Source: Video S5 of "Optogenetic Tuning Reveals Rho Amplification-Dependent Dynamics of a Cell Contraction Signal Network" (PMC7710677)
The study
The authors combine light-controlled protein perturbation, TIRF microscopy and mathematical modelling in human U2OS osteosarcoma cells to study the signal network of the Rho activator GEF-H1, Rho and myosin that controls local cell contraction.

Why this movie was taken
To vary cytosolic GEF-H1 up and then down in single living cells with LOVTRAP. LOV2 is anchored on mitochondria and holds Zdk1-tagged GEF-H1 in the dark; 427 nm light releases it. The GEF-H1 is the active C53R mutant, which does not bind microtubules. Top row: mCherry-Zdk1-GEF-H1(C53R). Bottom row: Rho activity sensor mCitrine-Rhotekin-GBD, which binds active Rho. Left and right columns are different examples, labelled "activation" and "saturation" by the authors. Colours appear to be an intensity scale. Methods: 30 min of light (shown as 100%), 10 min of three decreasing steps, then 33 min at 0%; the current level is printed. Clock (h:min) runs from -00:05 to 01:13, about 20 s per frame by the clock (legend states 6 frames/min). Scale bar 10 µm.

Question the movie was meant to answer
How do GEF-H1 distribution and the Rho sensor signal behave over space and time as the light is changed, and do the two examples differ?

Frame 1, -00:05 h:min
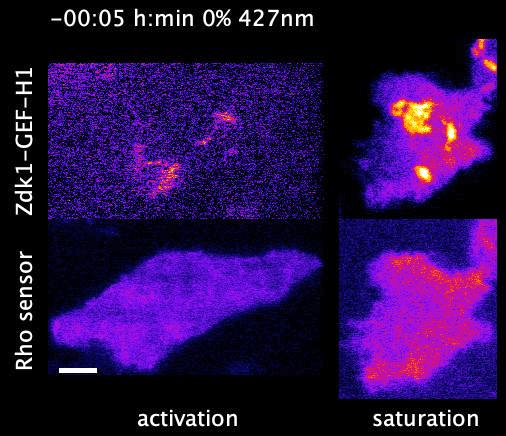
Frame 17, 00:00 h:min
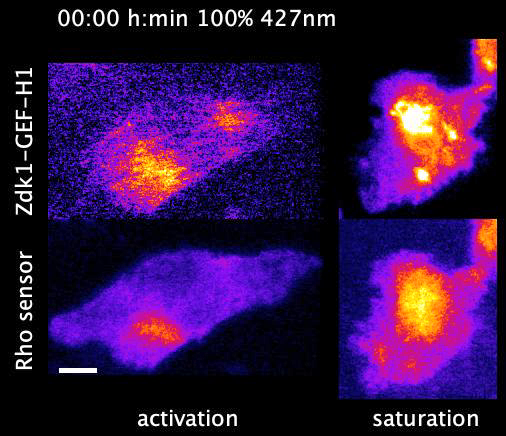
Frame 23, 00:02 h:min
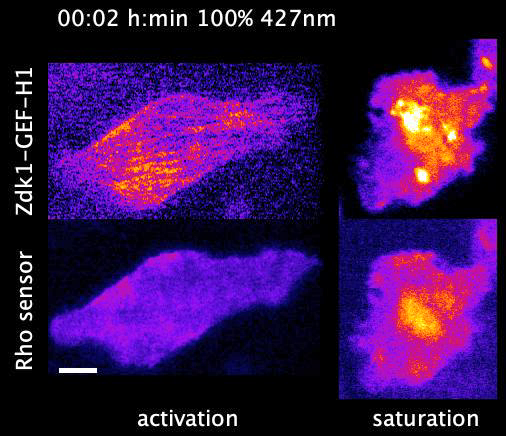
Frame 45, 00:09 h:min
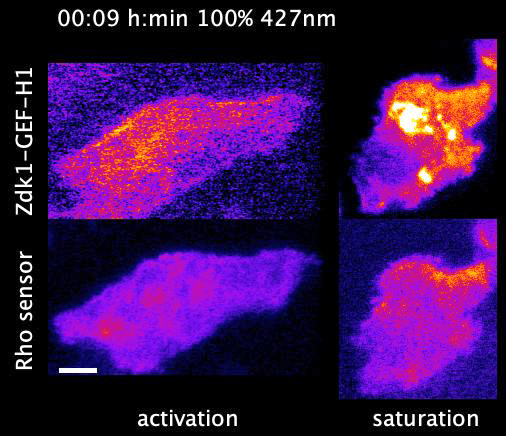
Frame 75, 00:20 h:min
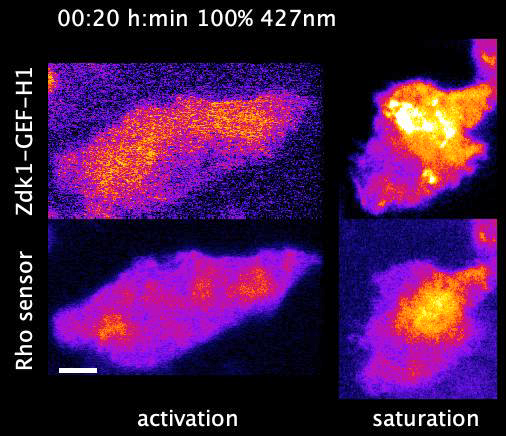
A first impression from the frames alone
Rho sensor baseline stays raised long after GEF-H1 is recaptured. Seen: the sensor is even and low in the first dark period, rises between patches during light, and remains visibly higher across most of the cell up to 33 min after light-off, although GEF-H1 has returned to clusters. Inference: the network may have a lasting memory of stimulation, such as a second stable Rho state, lasting change in endogenous GEFs or GAPs, or residual free GEF-H1. Flatter basal contact or rising sensor expression would give the same picture.

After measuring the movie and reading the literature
Rho signal stays raised after its trigger's removal
In one of the two cells filmed, the fluorescent reading of the contraction switch Rho rose by almost half while its activator was freed with light and stayed up for half an hour after recapture, but the cell also spread and its other colour brightened in step, so a lasting Rho memory cannot be told from a changed view of the cell.

The test that would decide the cause, a membrane marker or non-binding sensor in the same cell, is not in this data set. What follows is one cell of two.

The first reader is right about the pixels. In the activation cell the Rho sensor sits at index 50-52 before light, reaches 85 around light-off and is still 76 half an hour later, when GEF-H1 is back in clusters. The dim tenth percentile follows (43 to 63), and nearly all the interior ends 1.3-1.7 times brighter. Pulsing does reverse: local variation falls from 7-11% to 3.8%. The saturation cell shows no rise; its floor falls from 68.7 to 60.9. The authors plot the activation cell in camera units in Figure S4B, about 210 before and about 345 at the end. The text I read speaks of reversible dynamics and does not mention the level.

Leftover free GEF-H1 is a weak cause: its diffuse signal falls fourfold in the dark while the sensor floor falls about 2%. A second stable state of the published loop is unlikely: at the fitted values I found one non-zero steady state at 14 of 14 GEF-H1 levels, though a related model can be bistable elsewhere.

The strongest caution is the second colour. Release takes about a minute, yet over the next half hour of constant light diffuse GEF-H1 rises 46%, as the sensor floor does (r = 0.88). Active Rho recruits GEF-H1, but in fast pulses GEF-H1 moves 0.64 as much as the sensor, against 0.83 in the slow rise. The footprint grows 16%, and more clustered GEF-H1 is seen near the glass. A cell lying closer to the glass could do this. Area growth after a Rho GEF stimulus is published in endothelial cells. The sensor was also drifting up before light.

Several results go against that reading. Mean GEF-H1 dips in the first minutes while the sensor floor rises; blocks correlate only 0.30; clustered GEF-H1 later falls while the sensor floor stays; edges blur. The rise stops when light is withdrawn, and in Video S4 a GEF-dark neighbour does not rise while the GEF-rich cell does. Against a memory, opto-LARG responses elsewhere return to baseline.

Verdict: real in 1 of 2 cells, already plotted, cause unresolved. Changed contact about 45%, sustained Rho about 28%.

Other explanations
1. Truly sustained Rho activity (endogenous GEF/GAP or mechanical feedback), about 28%. For: rises with GEF release and stops rising when light is reduced; a GEF-dark neighbour in mmc5 does not rise (1 of 1). Against: ratio raised over the whole footprint, second colour rises too, 1 of 2 cells lacks it, published opto-LARG actin, myosin and strain energy returned to baseline.
2. Second stable state of the authors' own GEF-H1/Rho/myosin loop (under 5%, part of rival 1). Against: at the fitted modes only one non-zero steady state at 14 of 14 GEF-H1 totals tried, and simulated Rho approached it after a step up and down (6 of 6 runs). Limits: some runs had not left zero before the step, and only the fitted modes were tried. A related model is bistable for other parameters.
3. Residual free GEF-H1, about 8%. For: GEF ends slightly above its first-dark level, and the model gives about 24% more steady Rho for a 20% GEF increase (0.01735 to 0.02148). Against: GEF fell 11.9 to 3.0 while the sensor 10th percentile fell only 64.5 to 63.3; S4B shows GEF at 0 by about 57 min.
4. Rising sensor expression or recovery from handling, about 14%. For: already +0.55/min before light. Against: rise stops at light-off, saturation cell declines; bleaching could hide continued synthesis.
5. Photochromic brightening of mCitrine by 427 nm, about 3%. Against: dim areas dropped at light-on (44 to about 35-39) and did not fall at light-off.
6. Display scaling: not the main cause; S4B plots the rise in camera units and background is stable.

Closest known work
PMC7710677 (source, opened): same cell plotted in S4B; nothing is left as new except pointing out the level.
PMC10393062 Opto-RhoGEFs (opened): with OptoP63 cell area falls, then recovers and increases during light; resistance ends above baseline and rises further after 2 h of light. Same: after-effect of a Rho GEF. Differs: endothelial cells; area and resistance, not a Rho sensor level.
PMC5477492 opto-LARG (opened): actin, myosin and strain energy return to baseline after 15 min. Opposite outcome; local and shorter; other readouts.
PMC11966648 (opened): model of the same network, bistable for some parameters. Theory only.
PMC4802415 (opened): history-dependent RhoA activity and lasting stress fibres on PAK inhibition. Same: lasting high Rho. Differs: drug, Rac-Rho loop, MDA-MB-231.
PMC5716289 Graessl 2017: tried, not in the open collection. PMC12113259: search only, not opened.

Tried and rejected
Display rescaling (S4B in camera units). Steady drift through the movie (rise stops after light-off). Residual GEF-H1 as sole driver (fell fourfold, sensor floor fell about 2%). Mitochondria-site origin: end/pre ratio correlates 0.35 with late GEF map, and GEF-poor areas also rise, 46.9 to 67.2. Pulse-site origin: correlation 0.19. Multiplicative versus additive gain: slope depends on method (1.56 ordinary, 2.27 orthogonal), not decisive. Bistability at the fitted parameter modes. Constant-condition movies as drift controls: mmc7 flat over 22 min, mmc8 too short (78 s); mmc3 and mmc4 viewed as frames only.

